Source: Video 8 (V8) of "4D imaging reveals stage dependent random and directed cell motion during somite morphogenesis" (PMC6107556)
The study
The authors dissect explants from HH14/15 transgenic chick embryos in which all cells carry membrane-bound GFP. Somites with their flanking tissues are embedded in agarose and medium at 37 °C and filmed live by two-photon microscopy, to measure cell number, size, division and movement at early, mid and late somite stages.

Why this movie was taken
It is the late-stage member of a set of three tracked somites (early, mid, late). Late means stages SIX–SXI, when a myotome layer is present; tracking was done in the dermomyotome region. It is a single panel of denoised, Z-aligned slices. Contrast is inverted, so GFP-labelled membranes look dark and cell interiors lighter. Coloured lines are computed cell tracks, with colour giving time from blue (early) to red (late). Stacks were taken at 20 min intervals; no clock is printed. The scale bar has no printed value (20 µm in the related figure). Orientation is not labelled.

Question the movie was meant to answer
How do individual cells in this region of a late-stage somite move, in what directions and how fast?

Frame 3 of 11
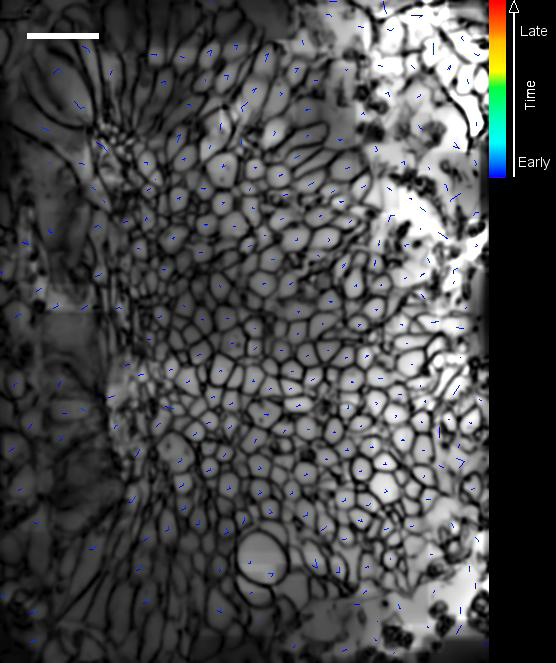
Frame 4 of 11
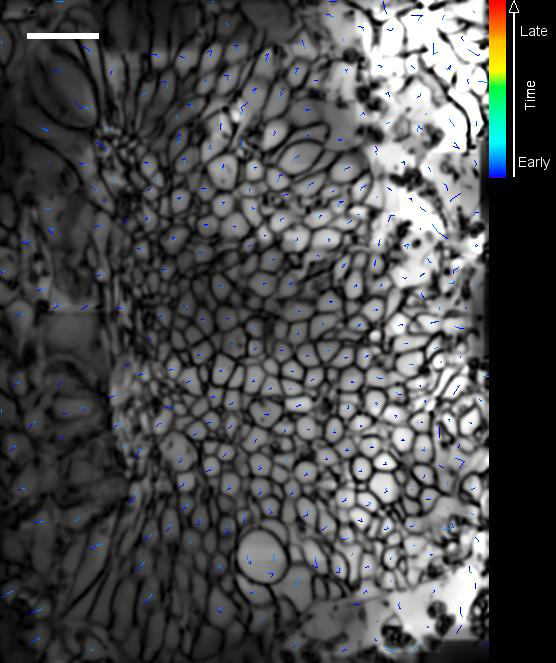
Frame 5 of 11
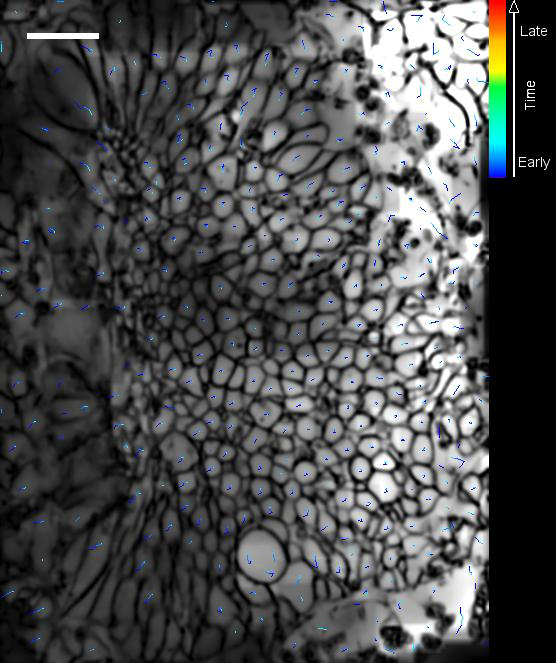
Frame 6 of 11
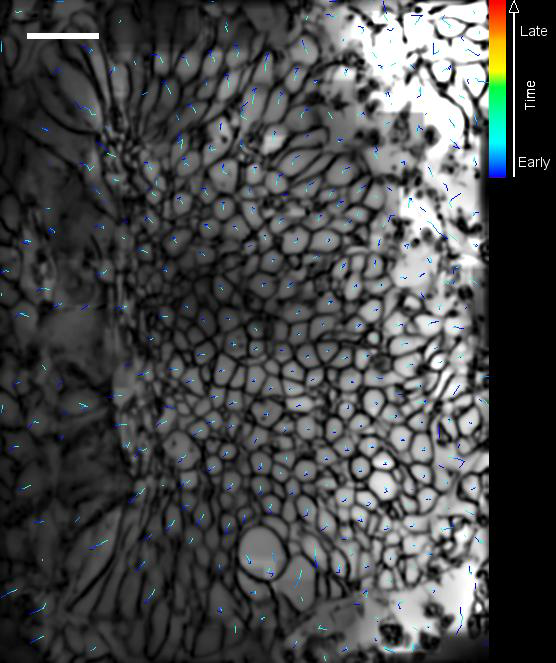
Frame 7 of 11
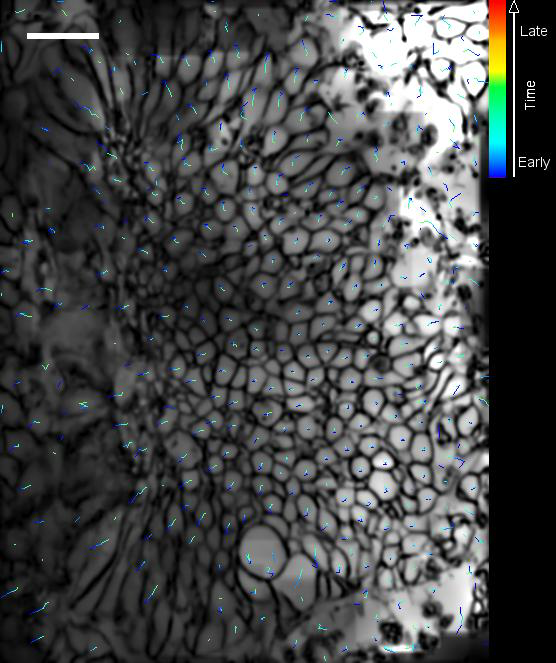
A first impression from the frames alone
A second giant profile opens next to the first and enlarges until the two form a pair. A small polygon beside the largest round profile becomes about 10 µm across at frame 3, about 15 by 12 µm at frame 5 (if the bar is 20 µm), and is the larger of the two by frame 10. Surrounding cells bend around it while most of the sheet keeps its pattern, so it looks like a local expansion. Neither profile cleaves over about 3 h, which is too long for an ordinary mitosis. Inference: fluid-filled lumens, swollen or necrotic cells, an engulfed cell, or polyploid cells. That the second arises next to the first, and not at a random place, suggests a local cause such as a leak, a shared stress, or one branched cavity entering the plane twice.

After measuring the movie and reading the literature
A new giant cell-like body swells beside another
In one filmed late-stage chick somite, a small profile widens over about three hours into a 13 µm round body beside a similar giant, and neither splits; what the bodies are, and whether the new one gained volume or only changed shape, was not tested.

The first reader saw a second giant profile open beside the largest round profile in a late-stage somite. It is there, as one event in one somite. Traced outlines show it widening from 53 µm² at frame 3 to 141 µm² at frame 11 and passing its neighbour at frame 9, with no cleavage (at 0.25 µm/px). In 102 linked ordinary cells the area ratio over those frames had a median of 0.89 and a maximum of 1.58, against 2.7 here, although the linking would have dropped any cell that became as large. The reader's lengths are about 11% too long.

The main worry was focus. The paper's own files allow a test: V3, a depth stack, is the same somite flipped vertically, and frame 1 of V8 matches its slice 50 with correlation 0.96 around the pair. The plane then drifts by a few micrometres at most, though late matches are weak. In that stack the first giant is visible through about 15 µm, while no giant lies at the second one's site from about 8 µm above to 15 µm below. Slice change alone is therefore unlikely. Volume was not measured over time, so a tall cell rounding up remains possible.

Identity and cause are untested. I favour a swollen, stressed or dying cell (about 45%). The first giant's centre is clearer than its neighbours, which less haze could also produce, and some mid-stage giants in V4 hold membrane fragments, which these two lack. A rounded, perhaps arrested, mitotic cell is about 25%; against it, the source allows about 25 min for splitting and the first giant lasts 200 min. A fluid space is about 18%. Flow from the first giant into the second is not supported, because the first shrinks no more than ordinary cells.

Close groups of giants appear in 3 of 5 other movies, but these come from at most two somites and none could be depth-tested. A shared local cause is thus only a suggestion.

The source, the only paper opened, shows such profiles in Fig. 2C and counts divisions by size and roundness, at least 12 µm across. Both giants reach about that diameter, so its filter may count them; I did not run it. It does not describe widening without cleavage in the passages read, and reports no sign of apoptosis. Seven searches found no matching report among openings. The finding is real but modest: a caution about reading large round profiles as divisions.

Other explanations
1. Cell rounded for mitosis, perhaps arrested: about 25%. FOR: the source treats large round cells as dividing; a tall cell can become a wide sphere at constant volume, and B's starting volume was not measured. AGAINST: the source gives about 25 min for splitting, while A stays giant for 200 min and B widens for 160 min with no cleavage; B lies at the outer, basal margin, whereas such mitoses are usually apical (established knowledge).
2. Fluid-filled space between cells: about 18%. FOR: clear centre, rounded wall. AGAINST: A's wall is no brighter than ordinary membranes (peak 202-224 against 222-236) and no connection is seen. Fluid passing from A to B is not supported: A's fall from frame 3 to 11 (ratio 0.87) equals the control median (0.89).
3. Polyploid, fused or engulfed cells: about 5%. No nuclear marker; no fusion or inner cell seen.
4. Slice change alone, or a giant entering from beyond the searched depth: about 5%. Contradicted by checks, though drift at late frames rests on weak correlations.
5. Processing artefact: under 2%. B has a continuous outline over nine frames.

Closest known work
Nearest and only paper opened: PMC6107556 (the source). Same movie and same class of large round profiles, shown in Fig. 2C and read as dividing cells. What is left as new: one depth-tested case in a late somite where a profile widens beside a persistent giant and neither cleaves.

Seen only as search openings, not opened: PMC11393741 (oncosis review, swelling as a death route); PMC4128758 (multiphoton phototoxicity in fly embryos); PMC8445475 and PMC10656516 (lumen coarsening theory and vesicle microlumens); PMC2759537 (chick somite formation in 3D/4D). None of these openings describes paired giant profiles in dermomyotome. Seven searches in all.

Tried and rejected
Two watershed segmentations of the giants were rejected because track lines and tone steps broke up the profiles; replaced by polar shortest-path outlines checked by eye. Watershed was kept only for controls, with the size limit stated above. Matching V7 to V2 failed (scores near background). Interior grey level and wall brightness did not separate cell from lumen. Slice change as main cause: tested and rejected. Fluid transfer from A to B: A's shrinkage equals control shrinkage, so dropped as support.

